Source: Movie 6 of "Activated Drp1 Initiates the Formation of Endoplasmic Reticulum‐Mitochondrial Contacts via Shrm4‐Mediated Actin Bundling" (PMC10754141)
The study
The authors study the protein Drp1, the endoplasmic reticulum and mitochondria in vascular smooth muscle cells, mice and rats. In the rat part, Sprague-Dawley rats are made ischemic by withdrawing about half of their blood, with or without the Drp1 inhibitor Mdivi, and organ and heart function are measured.

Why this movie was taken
It is one of three contractility recordings of acutely isolated heart muscle cells (normal rat, ischemic rat, ischemic rat given Mdivi). By its caption number, this is the ischemic rat without Mdivi; the frames carry no group label. The top panel is a greyscale transmitted-light view of one cell, unstained, with a magenta measuring box. The lower panel holds black, blue and red traces and vertical lines; they are not explained, but are probably the software's readout of the stripe pattern in the box, as the paper calculates sarcomere length from video. Frame interval, scale, pacing and length of ischemia are not given.

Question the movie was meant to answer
Does this cell contract, and how do its length and stripe spacing change over time?

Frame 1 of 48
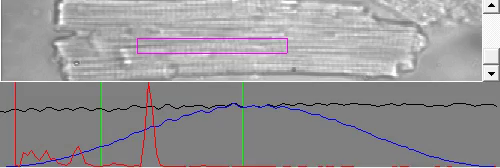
This is a single heart muscle cell, a rod packed with myofibrils that run lengthwise, each a chain of sarcomeres. In a healthy cell, depolarisation opens L-type calcium channels in the T-tubules, and the entering calcium triggers a larger release from the sarcoplasmic reticulum through ryanodine receptors. Calcium binds troponin C, myosin pulls on actin and every sarcomere shortens; SERCA and the sodium-calcium exchanger then remove the calcium, and the cell relengthens. Mitochondria between the myofibrils supply ATP for crossbridge cycling and calcium pumping, so blood loss could weaken the beat or slow relaxation. The recording tests whether this cell, probably from an ischemic rat without Mdivi, can still shorten and recover.

For now the cell has kept its architecture: it is elongated, with straight myofibrils, fine cross-striations and stepped ends where intercalated discs once joined it to neighbours. It has not rounded up into hypercontracture, as calcium-overloaded or ATP-depleted myocytes often do. The striations in the measuring box are regular enough to give one dominant sharp peak, if that trace is a spatial-frequency spectrum. The cell is probably at or near rest, but one frame cannot establish diastole or show whether it can contract.

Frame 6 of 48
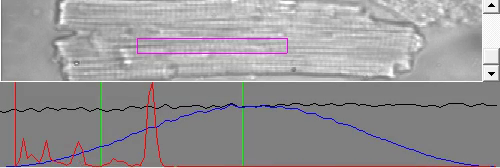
The cell rests through the first five frames, then starts to contract: by frame 6 the free end on the side away from the notched end has drawn inward by about 0.9% of cell length. The notched end moves inward much less, by no more than about a quarter of a percent, so the cell appears held at a point near that end, perhaps by sticking to the dish. The dominant peak stays put during rest and steps toward higher values in the same frame. The stripes themselves are about 1.3% closer together; the trace moves in coarse steps and would suggest more.

That coincidence supports both the spectrum reading and the earlier guess that the cell began in diastole. Sarcomeres in the box shorten by about as much as the whole cell, which points to active crossbridge pulling along its length rather than drift. Calcium release has probably just engaged the thin filaments, so excitation–contraction coupling still works, though whether a pacing pulse triggered it is not shown. One early frame cannot yet tell whether the beat is weak.

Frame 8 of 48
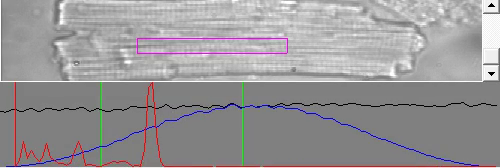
The contraction already seems to have passed its peak, and the cell is beginning to relax. Through frame 7 the free end stays drawn in and the dominant peak stays at its shifted value. By frame 8 that end has edged outward again by well under 1% of cell length, while the peak has broadened back toward its resting side, as expected if the sarcomeres in the box are lengthening. The notched end still barely moves.

Each change is tiny, but their agreement favours early relengthening. Probably SERCA and the sodium-calcium exchanger are lowering cytosolic calcium, so crossbridges detach and elastic recoil, partly from titin, stretches the sarcomeres.

If this is the whole twitch, it is shallow: about 1% or less of cell length, whereas healthy, unloaded rat myocytes often shorten by roughly 5–10%. Weak calcium release, reduced myofilament response or limited ATP could each explain that, as could adhesion to the dish or a peak missed between frames. Contraction alone cannot tell these apart.

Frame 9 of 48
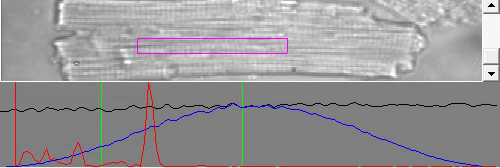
The cell goes on relengthening but has not finished. The free end moves outward by another 0.2% of cell length, a real step of about a fifth of the twitch, and roughly a third of the original shortening remains. The dominant peak, broad and flat-topped at frame 8, is again narrow and stands on its resting, lower-frequency side, but its coarse steps hide the remainder: the stripes in the box are also still slightly short.

This supports the earlier reading of relaxation. Crossbridges are letting go, so cytosolic calcium has probably fallen a long way from its peak, and enough ATP remains for myosin to detach and SERCA to pump. A cell in rigor or gross calcium overload would be expected to stay short.

The contraction appeared within one frame, whereas relaxation is still incomplete three frames after onset. Without a frame interval, that cannot show whether the return is slow in absolute terms. The twitch is shallow, but a drawn-out relaxation now has to be considered too.

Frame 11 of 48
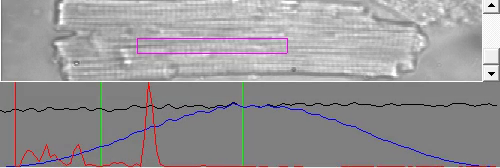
The cell completes most of its relaxation and approaches diastole. The free end moves steadily outward through frames 10 and 11 by about 0.2% of cell length, leaving roughly a tenth of the twitch to recover, and the stripes in the box return to within about 0.2% of their resting spacing. The coarse stripe peak does not resolve this and simply stays near its resting position. This is the slow tail of relengthening, probably as the last crossbridges detach and elastic recoil restores length. Recovery has therefore taken about five frames, much longer than the one-frame onset.

No second shortening or travelling band of contraction follows. Spontaneous calcium release from an overloaded sarcoplasmic reticulum can produce such aftercontractions, so their absence gives no sign of overload here, though so few frames cannot exclude it. Calcium is probably still settling to its resting level before the next trigger, and the shallow twitch rests on one beat.

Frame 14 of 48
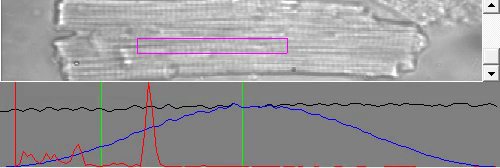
The cell reaches full diastole. From frame 11 to 14 the free end recovers its last small deficit, less than 0.1% of cell length, and the stripes settle at resting spacing with their peak sharp and fixed. The small low-frequency bumps that rise and fall in the same trace lie away from the sarcomere peak and probably reflect uneven brightness, not contraction.

The tail seen at frame 11 therefore fades out rather than stopping abruptly, and no aftercontraction or local wave of shortening interrupts it, which slightly strengthens the case against gross calcium overload. By frame 14 only a few percent of the twitch, if any, remains. The length the cell settles at suggests that crossbridges are mostly detached, with titin and the rest of the cell's elastic framework setting sarcomere length, while calcium probably stays low and the sarcoplasmic reticulum keeps its store for the next release. Small calcium sparks would be invisible here, and a second beat is still needed to judge whether the shallow twitch is typical.

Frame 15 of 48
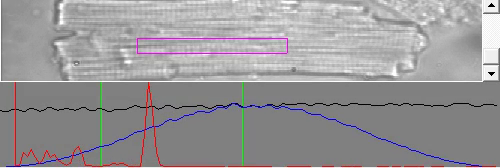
The cell did not visibly change: it is still in diastole. The sarcomere peak is as sharp and in the same place as at frame 14, and both cell ends hold still. Only the small low-frequency bumps reshuffle, which again fits uneven brightness rather than contraction because the stripe spacing does not follow them.

The cell is now back at the length it had before the first beat, so relaxation, though drawn out, was complete. Resting tension therefore looks stable, with no slow shortening of the kind that rising diastolic calcium or loss of ATP would be expected to cause. This says nothing new about how strongly the cell can contract. Ryanodine receptors are probably recovering from their last release while the sarcoplasmic reticulum holds its calcium for the next trigger, though neither can be seen without a calcium indicator.

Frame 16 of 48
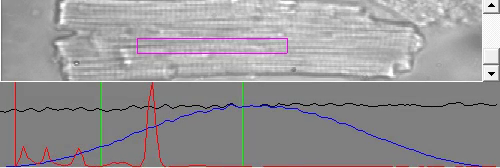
The cell begins a second contraction. Between frames 15 and 16 its free end draws inward by about 0.9% of cell length, with the rounded tip and the step beside it moving together, while the notched end moves in by only a quarter of a percent or less. In the same frame the sarcomere peak steps to higher frequency, and the stripes are about 1.2% closer together, much as at frame 6. The box thus shortens by about the same fraction as the whole cell, so the sarcomeres seem to contract together rather than in one strong patch.

Ten frames separate the two onsets, so the sarcoplasmic reticulum has probably refilled and the ryanodine receptors have recovered enough to release calcium again. The sudden, coordinated shortening fits a triggered, cell-wide release better than a slow local calcium wave. One interval cannot separate electrical pacing from spontaneous beating. The first twitch was not a lone event, but whether this one is equally shallow depends on how far shortening goes next.

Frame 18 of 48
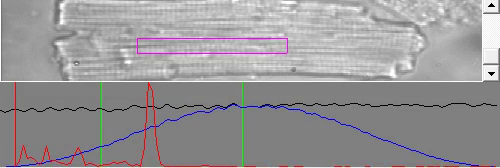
The cell is already relaxing from its second contraction, in the same sequence as the first. Through frame 17 its free end stays drawn in and the sarcomere peak holds its shortened value. By frame 18 the rounded tip and the step beside it have moved outward together by roughly 0.4% of cell length, while the peak has broadened back toward its resting side. Crossbridges are probably detaching as SERCA and the sodium-calcium exchanger lower calcium, letting titin and other elastic elements restore length.

Onset, one-frame hold and first relengthening each fall ten frames after their counterparts in the first beat, and the shortening again reaches only about 1%. So the shallow twitch repeats, with no sign of strong–weak alternation between these two beats, suggesting that calcium release and removal recover similarly each time. However, the frames sample both beats at nearly the same phase, so a brief, deeper peak could have been missed twice, and adhesion at the notched end could still limit shortening.

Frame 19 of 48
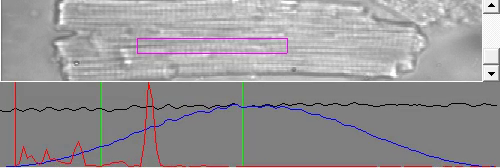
The cell continues its second relengthening. The free end moves outward by another 0.2% of cell length, leaving about a quarter of the shortening still to recover. At frame 18 the stripe peak already stood at its resting position but kept a shoulder on the shorter-spacing side; by frame 19 that shoulder has shrunk, while the stripes themselves remain a few tenths of a percent short. Probably calcium is still leaving troponin C as SERCA and the sodium-calcium exchanger clear it, and the remaining crossbridges are letting go.

At the same stage of the first beat about a third of the shortening was left, so relaxation repeats at a similar, perhaps slightly faster, pace. With no sign of slower recovery from one beat to the next, calcium removal and the ATP behind it seem to keep up at this beating rate. Both returns nevertheless stretch over several frames after a one-frame onset, and without a frame interval a uniformly slow relaxation cannot be excluded.

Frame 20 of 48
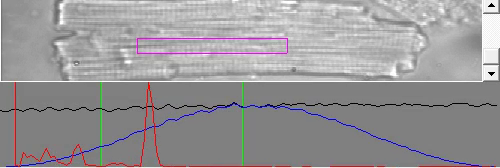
The cell nears diastole after its second beat. The free end moves out by a further 0.1% of cell length, so about a tenth of the shortening remains, and the stripes in the box are within about 0.1% of resting spacing as the sarcomere peak narrows. The low-frequency bumps change height again without any shift in stripe spacing, as they did during the first rest.

This beat reaches that point four frames after onset, against about five in the first, so recovery is not slowing; it may even be a little earlier, or simply sampled a little later. The stripes are also close to their earlier resting value, so little or no shortening is being carried over. Diastolic calcium is therefore probably not building up from beat to beat, and crossbridges still have enough ATP to detach. The twitch is small, and its gradual return is shared by both beats.

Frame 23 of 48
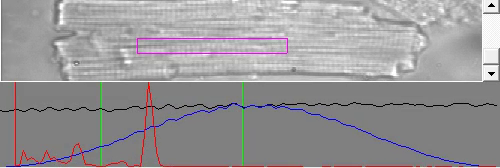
The cell completes the faint tail of its second relaxation and rests in diastole. From frame 20 to 23 the free end creeps outward by about 0.1% of cell length and then stops, while the sarcomere peak remains narrow at its resting position. The tail fades much as it did after the first beat, so nothing suggests that recovery is slowing.

The period just after relaxation is when an overloaded sarcoplasmic reticulum would be most likely to release calcium spontaneously and cause an aftercontraction. The cell has now passed through it quietly after both beats, so gross calcium overload looks less likely as the reason for the weak twitch, although small calcium sparks would still go unseen. SERCA has probably refilled the store by now. If the ten-frame rhythm holds, the next contraction should start near frame 26.

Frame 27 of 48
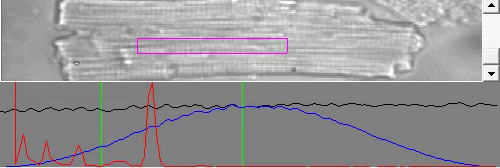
The cell starts its third contraction, one frame later than the earlier rhythm predicted. It stays in diastole through frame 26. By frame 27 the rounded tip and the step beside it have been drawn inward together by about 0.8% of cell length, while the notched end moves in by a quarter of a percent or less. The sarcomere peak steps to higher frequency in the same frame, and the stripes are about 1% closer together. The free end stands roughly 15% short of the position reached in the first two beats.

Onsets now fall at frames 6, 16 and 27. Steady pacing at slightly more than ten frames per beat would give this pattern, as would a small irregularity in spontaneous beating. Either way, calcium release has probably recovered again. If pacing is steady, this frame catches the twitch later after its onset, so the smaller shortening could be the start of relaxation; a slightly weaker beat, or one still shortening, is the alternative, which the next frame can test.

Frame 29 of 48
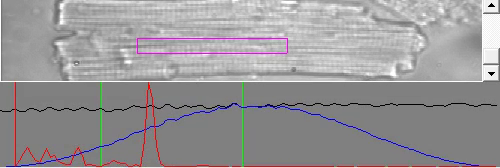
The cell has passed its third peak and is relaxing, without shortening further. By frame 28 the rounded tip has moved outward by about a quarter of a percent of cell length, and it moves out by as much again by frame 29, leaving about a third of the shortening. The sarcomeres in the box follow: their peak broadens toward the resting side at frame 28, then stands at its resting position at frame 29 with a small shorter-spacing shoulder, much as at frame 19. Crossbridges are probably detaching as calcium is again pumped away.

The smaller shortening at frame 27 now looks more like relaxation already beginning than unfinished contraction.

This beat lacks the one-frame hold seen in the first two, yet it passes half relaxation close to ten frames after the second beat did, although its onset appeared eleven frames later. A steady rhythm of about ten frames, with the fast onset falling just before frame 16 but just after frame 26, could explain most of this; a truly briefer twitch is the alternative. No deeper shortening appears, modestly strengthening the case for a shallow twitch, though a peak between frames 26 and 27 could still be missed.

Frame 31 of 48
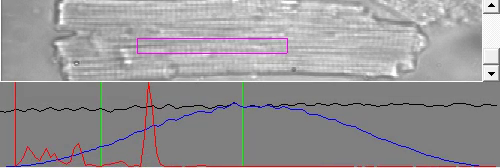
The cell completes most of its third relaxation and approaches diastole. The free end moves outward by about 0.2% of cell length over frames 30 and 31, more of it in the first, leaving less than a tenth of the shortening. The stripes in the box are back at resting spacing, with their peak at its resting position. The last crossbridges are probably letting go.

The free end at frame 30 stands where it stood at frame 20, ten frames earlier, although the onsets were eleven frames apart. That fits a steady rhythm near ten frames whose fast onset happens to be caught on different sides of a frame, but a briefer twitch remains possible.

The sarcomeres have now returned to the same resting spacing after three beats, so neither resting tension nor diastolic calcium appears to be building up. SERCA is probably still refilling the sarcoplasmic reticulum, and the next contraction should begin near frame 36 or 37 if the rhythm holds.

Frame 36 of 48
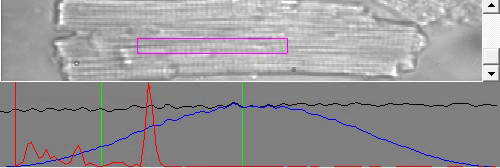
The cell did not visibly change: it rests in diastole from frame 31 to 36. The sarcomere peak stays sharp at its resting position in every frame and both cell ends hold still, while only the low-frequency bumps change height, with no shift in stripe spacing.

This is the third quiet rest, and no premature beat, aftercontraction or local band of shortening interrupts it. Nine frames after the last onset the cell has still not fired early, so the one-frame delay of the third beat has not been followed by a clearly irregular rhythm so far. The sarcoplasmic reticulum probably holds its calcium until the next trigger, with crossbridges mostly detached, although small leaks or sparks would be invisible here. The rest adds to the case for stable relaxation but says nothing about contractile strength. An onset at frame 37 or 38 would fit steady pacing at slightly over ten frames.

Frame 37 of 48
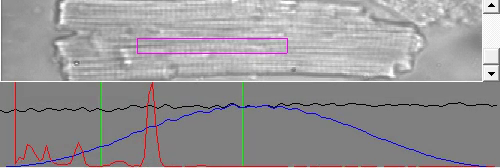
The cell starts its fourth contraction, on the frame a slightly-over-ten-frame rhythm allowed. The rounded tip and the step beside it draw inward together by roughly 0.8% of cell length while the notched end moves in by a quarter of a percent or less. In the same frame the sarcomere peak steps to higher frequency, and the stripes are about 1.1% closer together. Calcium release has probably again reached the whole cell within one frame, and crossbridges are pulling.

Onsets now fall at frames 6, 16, 27 and 37. A fixed interval between about 10 and 10.7 frames explains all four, so the late third beat needs no true irregularity. That favours steady pacing, though regular spontaneous beating would look the same.

The free end reaches the same point as at frame 27, about 15% short of its position in the first two beats. The third and fourth beats are therefore probably caught at nearly the same phase, and there is no further weakening between them or strong–weak alternation. Calcium cycling and ATP supply seem able to sustain this shallow twitch.

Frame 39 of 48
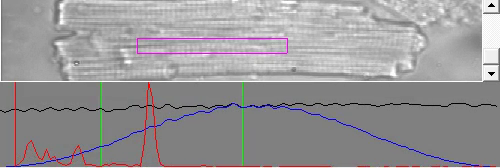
The cell is relaxing from its fourth beat and has recovered about two thirds of its shortening. By frame 38 the rounded tip and the step beside it have moved outward together by roughly a quarter of a percent of cell length, with an equal advance by frame 39. The sarcomere peak broadens toward its resting side at frame 38, then stands at its resting position at frame 39 with a small shorter-spacing shoulder. Crossbridges are probably detaching as SERCA and the sodium-calcium exchanger again remove calcium, leaving the sarcomeres in the box slightly short.

No hold appears: this beat follows the third rather than the first two, matching it almost exactly at each of the three frames after rest. Those two beats are therefore ten frames apart, with no drift in phase between them. A rhythm of about ten frames still fits, with the first two onsets caught on the other side of a frame, and a twitch that became slightly briefer after the second beat remains the alternative. In neither case does relaxation become slower, and no deeper shortening appears.

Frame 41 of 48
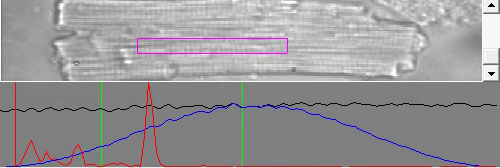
The cell completes most of its fourth relaxation and approaches diastole. The free end moves outward by a little over 0.1% of cell length by frame 40 and by less than 0.05% by frame 41, leaving about a tenth of the shortening. The sarcomere peak narrows at its resting position and loses most of its shorter-spacing shoulder at frame 40, staying that way at frame 41. The last shortened sarcomeres in the box have therefore probably relengthened as the remaining crossbridges let go.

The course again follows the third beat closely, so recovery has become neither earlier nor clearly later. That fits a steady rhythm with both beats caught at the same phase, but does not exclude twitches that became slightly briefer after the second beat.

The sarcomeres have now regained essentially the same resting spacing four times, giving no sign that calcium or tension is accumulating between beats. If the rhythm stays at about ten frames, the next contraction should begin at about frame 47.

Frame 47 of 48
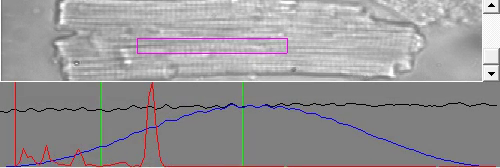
The cell starts its fifth contraction, on the frame the rhythm predicted. It rests quietly through frame 46, with the sarcomere peak sharp at its resting position. At frame 47 the rounded tip and the step beside it draw inward together by roughly 0.8% of cell length, while the notched end moves in by a quarter of a percent or less. The peak steps to higher frequency in the same frame, and the stripes are about 1.2% closer together. Cell-wide calcium release has probably recruited crossbridges throughout the myofibrils again.

Onsets at frames 6, 16, 27, 37 and 47 fit one fixed interval between 10 and 10.5 frames, and the last three are ten frames apart with matching positions, strengthening the case for pacing, though regular spontaneous beating is not excluded.

The last three shortenings are equal, and about 15% smaller at the sampled onset than the first two, probably because they are caught slightly later. Each starts from the same resting spacing, so the contraction looks weak but stable rather than progressively failing. Whether calcium release, myofilament response or adhesion limits its size remains unresolved. Relaxation from this beat has not yet been seen.

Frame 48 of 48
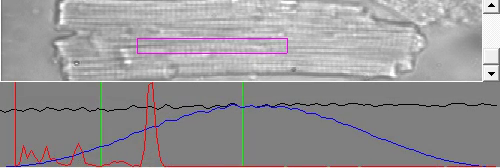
The cell begins relaxing from its fifth contraction, one frame after onset. The rounded tip has moved outward by about a quarter of a percent of cell length, recovering a third of the shortening. The sarcomere peak, narrow at its shortened value in frame 47, is now flat-topped and extends toward its resting side as the sarcomeres in the box lengthen. Crossbridges are probably detaching as SERCA and the sodium-calcium exchanger lower calcium.

The one-frame hold of the first two beats is again missing, and the free end stands where it did one frame after the third and fourth onsets. The last three beats are therefore ten frames apart with no measurable drift in phase. The change after the second beat was a single step, so it needs either the fast onset to fall on the other side of a frame or a slightly briefer twitch from then on.

The movie ends before this relaxation finishes. Overall the cell contracts regularly but shallowly, by about 1% both in length and in stripe spacing at the sampled moments. It then relengthens over three to five frames, and recovers fully after each of the first four beats. A weak, repeatable twitch with a gradual return is the best reading. Missed peaks or adhesion remain possible, and one cell cannot show that ischemia is the cause.

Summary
This heart muscle cell shortens when calcium, released from the sarcoplasmic reticulum after excitation, binds troponin C and lets myosin pull on actin. It relengthens as SERCA and the sodium-calcium exchanger remove calcium, crossbridges detach and titin recoils. Only the mechanical outcome is visible here; calcium and ATP are inferred.

The cell starts at rest with orderly sarcomeres. It contracts five times, with onsets at frames 6, 16, 27, 37 and 47. Each time the free end draws in by 0.8–0.9% of cell length, the notched end moves in by a quarter of a percent or less, and stripe spacing falls by 1.0–1.3%. Relengthening begins one or two frames after onset and is gradual: about a third of the shortening, or somewhat less, remains two to three frames after onset, and about a tenth after four or five. Quiet diastole follows. The first four beats recover fully; the fifth is only starting to relax at frame 48. The near-constant interval, about ten frames, fits pacing or regular spontaneous beating. Shortening at the sampled onset is about 15% smaller in the last three beats than in the first two, but does not decline further.

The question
The movie answers this mostly. The cell clearly contracts: length and stripe spacing change together at frames 6, 16, 27, 37 and 47, and reverse over frames 8–11, 18–21, 28–31 and 38–41. Frames 14, 23 and 36 show the same resting spacing, while frame 48 shows relaxation under way.

The twitch is shallow. In the companion recordings, sampled at the same ten frames per beat, the normal rat's cell shortens its stripes by about 7.4% and the Mdivi-treated rat's cell by about 4.8%; in lean control rats, myocytes shorten by about 5% of length [PMC9410105]. Relaxation also takes a larger share of the beat here: two frames after onset the normal cell has about 4% of its shortening left, whereas this cell still has a third or more. These are single cells, the true peak may fall between frames, and adhesion may restrain shortening, so an effect of ischemia is suggested but not shown. Without a frame interval or scale, speed and absolute sarcomere length remain unknown.

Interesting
1. Stripe spacing in the box and whole-cell length shorten by nearly the same fraction, and movement grows gradually along the cell from a still point near the notched end. Contraction therefore looks roughly uniform, with the cell probably anchored there. Confidence is moderate. Track stripes along the whole cell at high speed, on non-adhesive and adhesive surfaces.

2. Diastole is stable, with no aftercontraction or visible wave, but relaxation is drawn out relative to the normal cell. The deficit, if real, may lie in calcium release, calcium removal or myofilament response rather than resting overload. Confidence is moderate for quiet rest and the slower return in this cell, low for the cause. Record calcium and sarcomere length together, measure store content with caffeine, and test calcium sensitivity in permeabilised cells.

3. Beats one and two hold their shortening for one extra frame; beats three to five do not, and those three match each other. Steady drift of the sampling phase does not fit such a single step. A fast onset falling on the other side of a frame is the simpler explanation, since the normal cell's recording also begins to catch its onset earlier from its third beat; briefer twitches are the alternative. Confidence in a real change is low. Record faster with a stimulus marker and compare twitch durations across many beats.

